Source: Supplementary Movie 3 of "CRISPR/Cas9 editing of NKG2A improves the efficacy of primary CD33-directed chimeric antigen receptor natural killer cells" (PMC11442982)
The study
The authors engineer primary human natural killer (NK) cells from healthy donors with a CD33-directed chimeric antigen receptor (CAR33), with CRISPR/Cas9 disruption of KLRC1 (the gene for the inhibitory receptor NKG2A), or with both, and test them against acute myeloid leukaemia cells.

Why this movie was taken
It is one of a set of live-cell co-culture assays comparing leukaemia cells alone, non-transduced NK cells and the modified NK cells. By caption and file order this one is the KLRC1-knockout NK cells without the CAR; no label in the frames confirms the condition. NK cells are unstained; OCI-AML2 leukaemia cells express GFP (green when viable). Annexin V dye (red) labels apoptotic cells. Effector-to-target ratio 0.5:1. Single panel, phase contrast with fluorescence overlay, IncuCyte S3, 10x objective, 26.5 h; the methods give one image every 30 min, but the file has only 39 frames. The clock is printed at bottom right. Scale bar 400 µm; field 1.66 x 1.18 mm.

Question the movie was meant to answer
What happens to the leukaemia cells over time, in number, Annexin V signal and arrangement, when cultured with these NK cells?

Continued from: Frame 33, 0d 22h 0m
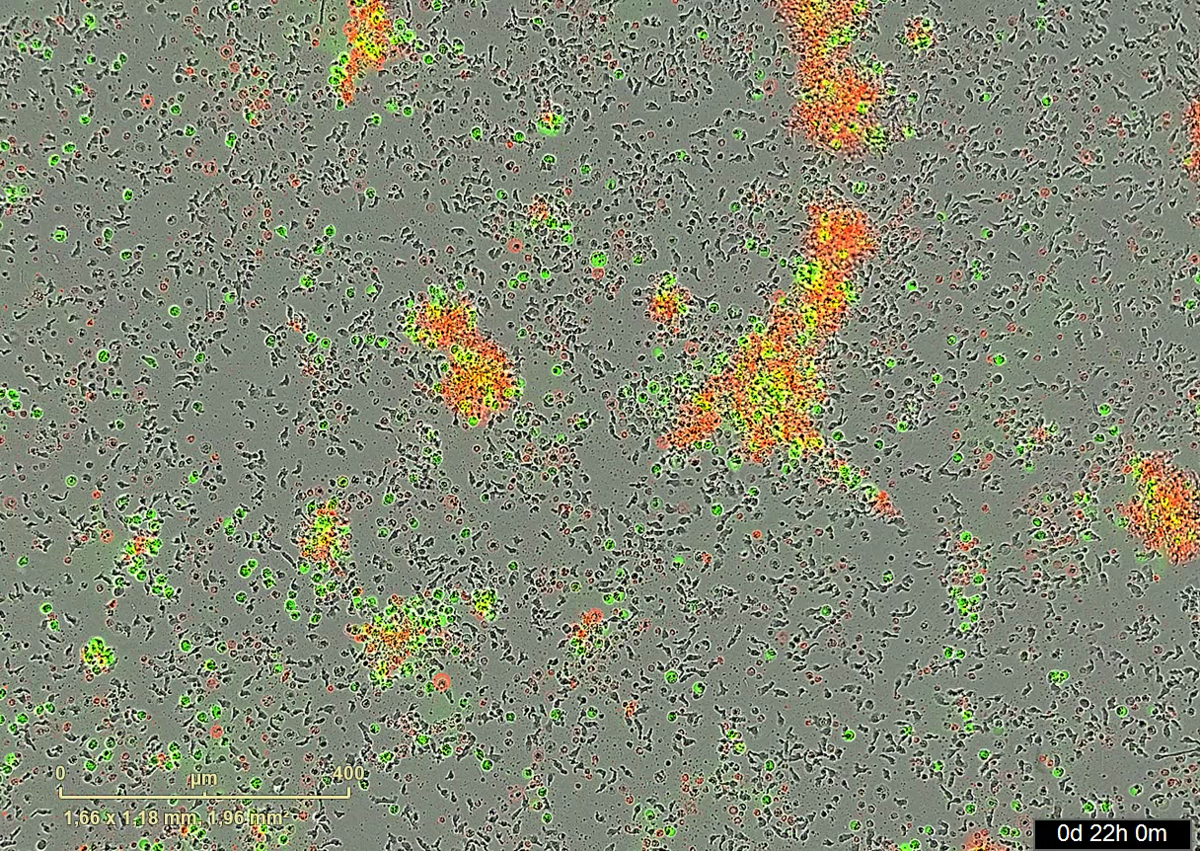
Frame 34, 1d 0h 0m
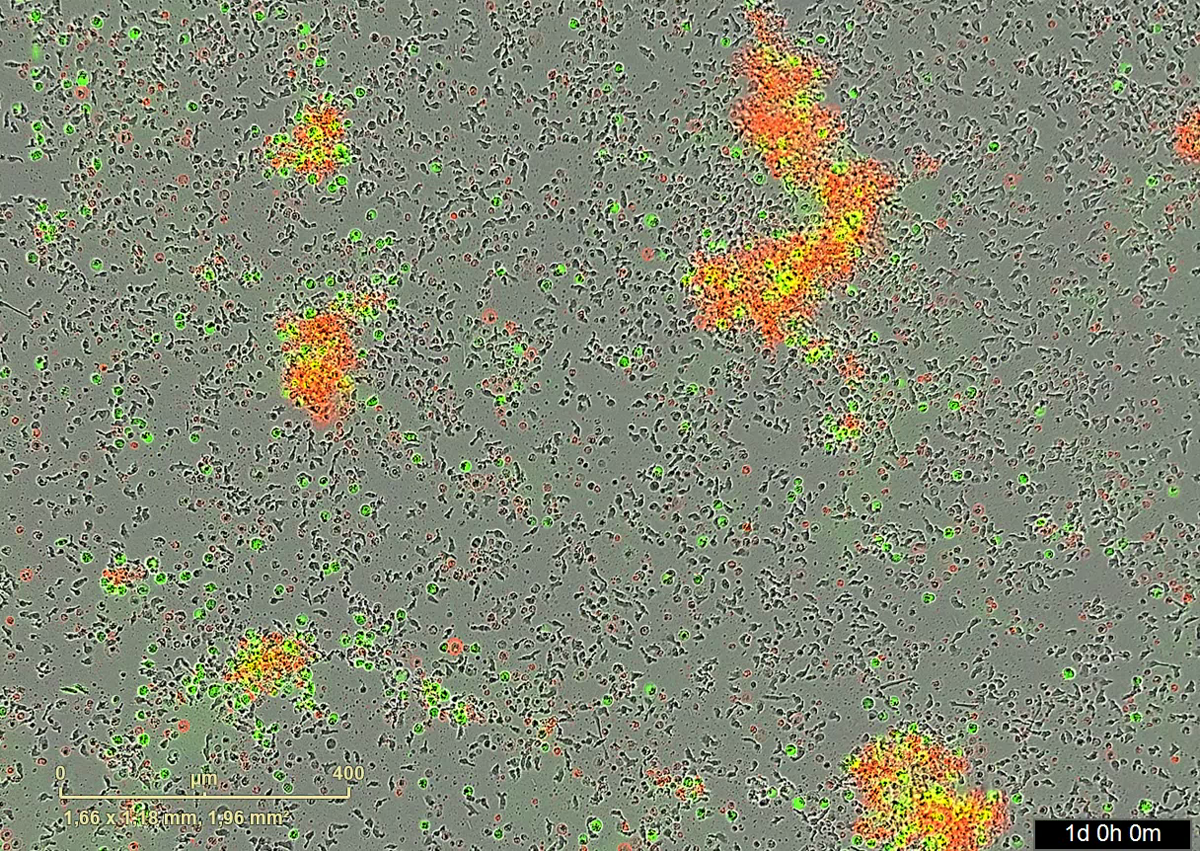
The central mixed aggregate has fused with the Annexin V-rich mass above it, closing a gap of roughly 65 µm to form one bent band more than 500 µm long. The small aggregate left behind earlier is no longer separate and was probably taken into the left arm. Drift could bring these bodies together, with NK-leukaemia adhesion holding them; the two-hour gap hides the sequence. On the left, the two-lobed mass has become more compact, still trailing a loose GFP-containing group.

In the central band, Annexin V now dominates more evenly, and GFP-bright leukaemia cells are reduced to scattered patches where they had filled much of the broad lower end. Compaction and rearrangement of stacked cells could produce this locally. Isolated GFP-bright cells, however, have fallen by about a sixth across the field since 22 h, which stacking cannot explain, so slow killing with GFP loss in late apoptosis is the likelier cause. Viable cells persist among many elongated NK cells, so killing remains incomplete at 24 h. The large cluster at the bottom edge has entered from outside, so its Annexin V is not new death.

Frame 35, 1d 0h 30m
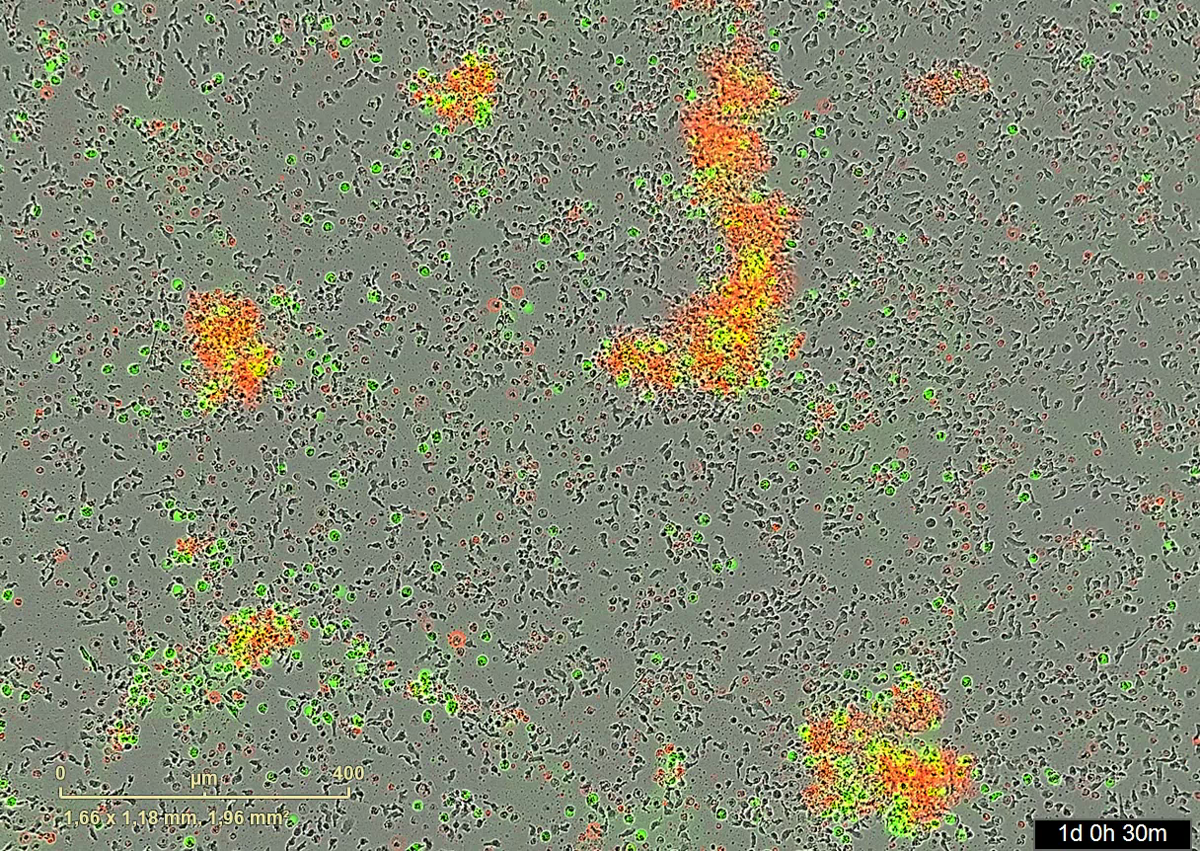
The mixed clusters slide and reshape over a layer of cells that moves much less, which supports weak attachment and local currents acting on bulky aggregates. The left mass and the aggregate above it part in roughly opposite directions, by about 130 and 210 µm, while an isolated Annexin V-positive cell and a small GFP-bright group nearby appear to shift only about 10-15 µm. A uniform plate shift cannot explain that, and about 7 µm/min is fast for NK traction alone.

Adhesion still holds the central band together: it swings leftward and straightens into a hook, and its junction with the upper mass survives as a neck. Its left arm is partly notched, and the bottom cluster opens into lobes, so NK-leukaemia contacts yield unevenly.

As the left mass moves off, GFP-bright leukaemia cells remain around its former site, so proximity to a death-rich cluster has not killed them. Annexin V shows no clear net rise.

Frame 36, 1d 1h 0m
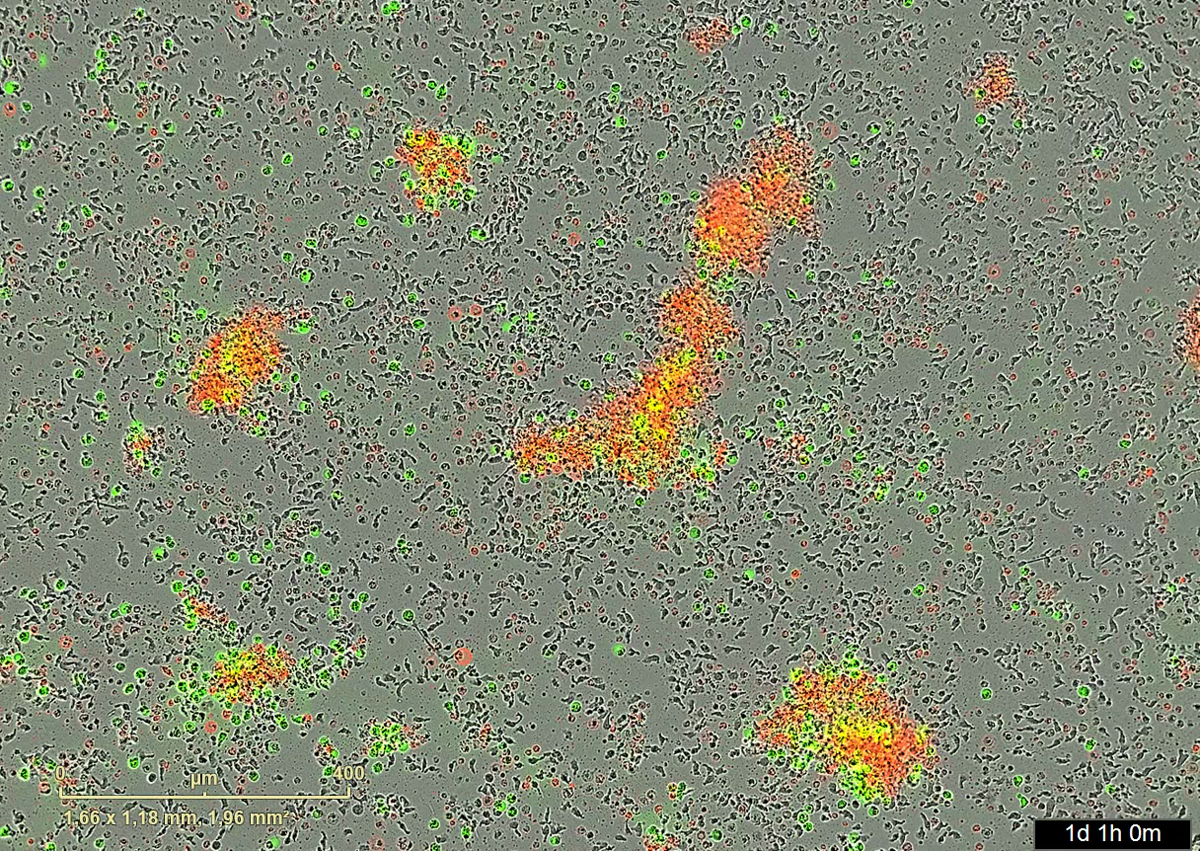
The mixed clusters keep deforming without coming fully apart. In the central band, the lower portion travels about 175 µm down and left while the upper masses follow mainly downward, so the junction between them stretches into a thinner neck that still holds, with GFP-bright leukaemia cells in it. The notch in the left arm fills in, and the lobes of the bottom cluster close into one compact body. Nearby free cells appear to shift only about 25-60 µm, again suggesting that currents drag weakly attached aggregates, while NK-leukaemia adhesion and local traction determine which links survive.

The left mass turns and narrows, and its GFP-rich lower end has probably become the small group now about 100 µm away, another sign that viable cells can leave a death-rich cluster.

GFP-bright patches remain in the central band and around the bottom cluster. Annexin V shows no clear net rise, so killing remains incomplete at 25 h.

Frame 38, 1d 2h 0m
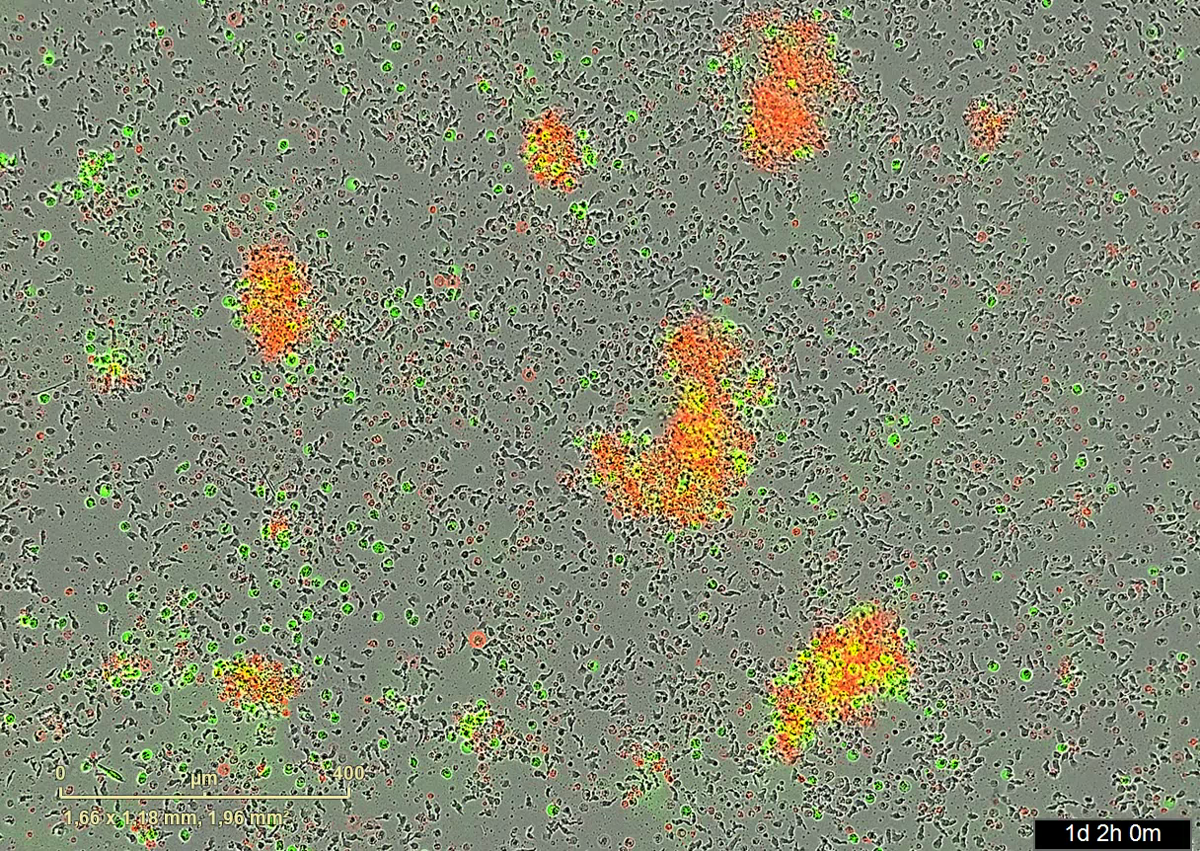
The central band breaks at the neck I described as holding at 25 h, so that adhesion was temporary. The link survives at 25.5 h; by 26 h the Annexin V-rich, GFP-poor upper mass has moved about 190 µm away, while the lower portion curls into a hook. Nearby free cells appear to shift only about 40-50 µm, so uneven current drag probably pulled apart weak NK-leukaemia contacts, with NK traction helping to reshape the hook. A small GFP-rich group on its flank is probably a free group newly captured.

The shed group on the left seems to rejoin its mass by 25.5 h, then part again. The lower-left cluster loses much of its GFP-bright fringe, but many viable leukaemia cells lie just beyond it, so dispersal explains this at least as well as killing.

Annexin V shows no clear net rise over the hour, but it now dominates nearly three quarters of the labelled area inside the aggregates. Isolated GFP-bright cells number about 260, roughly one seventh of the starting population and about a tenth fewer than an hour ago. Without a CAR, these NK cells have therefore probably removed most of the leukaemia cells, yet not all of them.

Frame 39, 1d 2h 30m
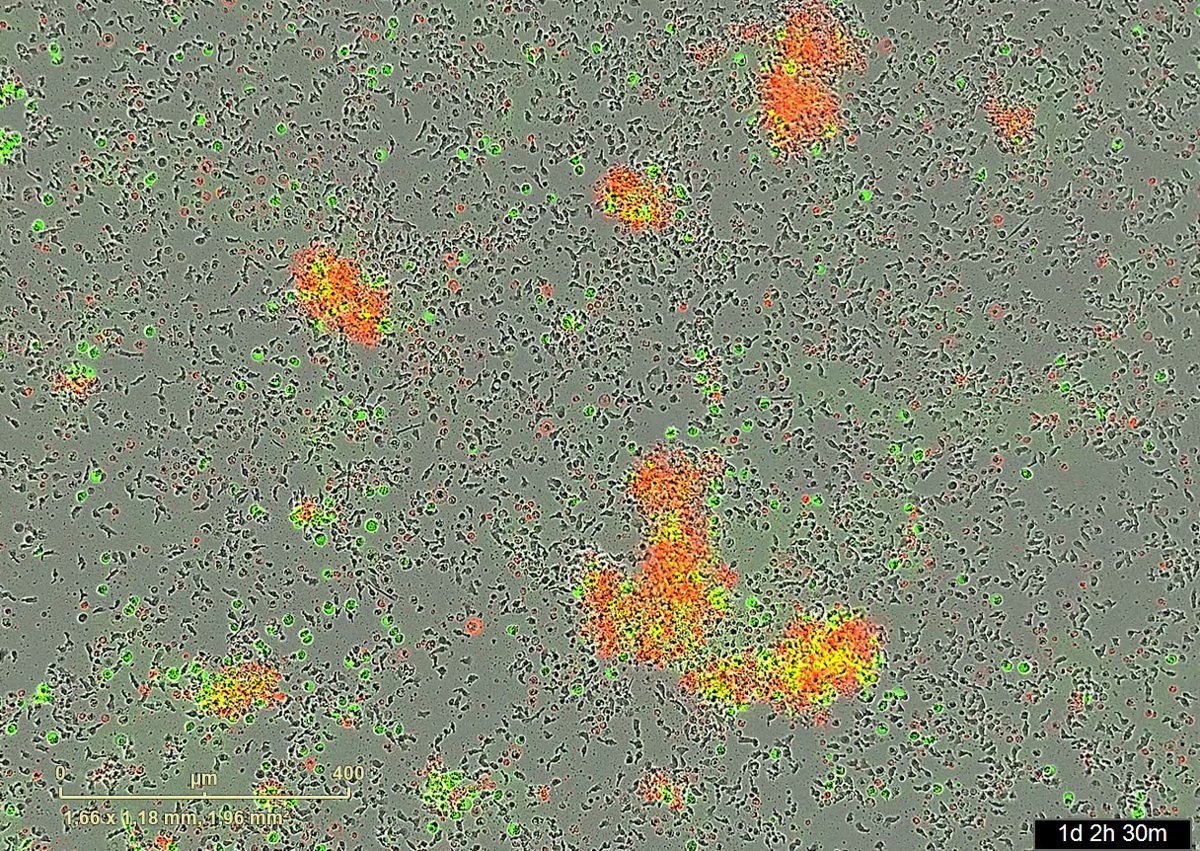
The central hook, a mixed NK-leukaemia aggregate, travels about 200 µm downward and reaches the lower-right cluster, which swings its GFP-rich tail toward it. By 26.5 h they touch or nearly touch, too recently to say the bond will hold. An isolated Annexin V-positive cell nearby shifts only about 20 µm, so local currents probably bring these weakly attached masses together, while NK-leukaemia adhesion keeps each one intact. The GFP-rich group I described as captured on the hook's flank has thinned, and a short string of GFP-bright cells lies behind the hook, so that capture was probably partial and brief.

The hook and its new neighbour keep their own Annexin V and GFP patterns, so this meeting shows no burst of killing. At the end the aggregates are mostly Annexin V-dominant, and about 250 isolated GFP-bright leukaemia cells remain among many NK cells, against roughly 1,870 at the start. In the companion leukaemia-only movie that population nearly triples, and with unmodified NK cells it still rises about 1.7-fold. The loss here is therefore unlikely to be spontaneous, and it fits stronger natural killing without the NKG2A brake, although one well per condition cannot prove it.

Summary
NK cells crawl among leukaemia cells and weigh activating against inhibitory signals; if these cells are the KLRC1 knockouts, the NKG2A-HLA-E brake is missing. Without a CAR, killing depends on natural recognition. At 0 h, leukaemia cells are mostly GFP-bright and dispersed. Within 3-4 h Annexin V roughly doubles and concentrates in new mixed clusters; it then stays near a plateau, dipping at 16-18.5 h mainly as clusters leave the field. By 12.5 h the clusters have coarsened into large masses, which join, split and swap partners to the end, probably through NK-leukaemia adhesion and NK traction, with currents carrying them, most clearly from 20.5 h.

The main trend is slow. Until about 8 h the area carrying GFP holds steady, so free cells thin mainly by gathering. It then falls steadily, to about a third of its starting value, while clusters change from an even mixture of GFP and Annexin V to about three quarters Annexin V-dominant. A level Annexin V signal with falling GFP probably means that dead cells break up as fast as new ones label, so killing is extensive though incomplete.

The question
Isolated GFP-bright, Annexin V-negative leukaemia cells fall from about 1,870 at 0 h to 1,000 at 7.5-8 h including those at cluster edges, then to about 450 at 18.5 h and 260 at 26.5 h. Annexin V doubles early and later dominates the aggregates. Arrangement goes from dispersed cells to a few large mobile masses. Stacking and clusters crossing the field edge blur cell totals, but the decline after 8 h happens without cluster growth. In companion movies, leukaemia cells alone form no comparable Annexin V-rich clusters and increase about 2.9-fold. With non-transduced NK cells, clusters form and Annexin V rises similarly, yet leukaemia cells still increase about 1.7-fold and under a quarter of the labelled cluster area is Annexin V-dominant at the end. Clustering therefore appears to need NK cells but not the knockout; the net leukaemia loss is what sets this well apart. The contrast supports a gain from losing NKG2A, but replicate wells and donors are needed.

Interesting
First, Annexin V alone would mislead: it reaches similar levels with non-transduced NK cells, whose leukaemia targets outgrow them. This is clear in the movies; why is less so. Fast clearance of dead cells is probable, and a membrane-integrity dye or a cumulative caspase reporter would test it.

Second, free GFP-bright cells fall at a nearly constant fractional rate, halving about every nine hours, at a nominal 0.5 NK cell per target. Each NK cell probably kills repeatedly: in other work one IL-2-activated NK cell killed on average four targets in 16 h (PMC1828617), while most resting NK cells killed none (PMC4820656). Labelled NK cells tracked singly would show whether few or many do the work. Survivors could be sorted for HLA-E, HLA class I and NKG2D or DNAM-1 ligands, then rechallenged.

Third, unstained cells seem more numerous than GFP-positive cells even at 0 h, despite that ratio, and from 4 h to the end unstained objects outside clusters nearly double. NK division, release from clusters, and dead leukaemia cells or debris without GFP could all add to this; debris makes the count rough. NK dye and CD56/CD33 flow cytometry would separate them.

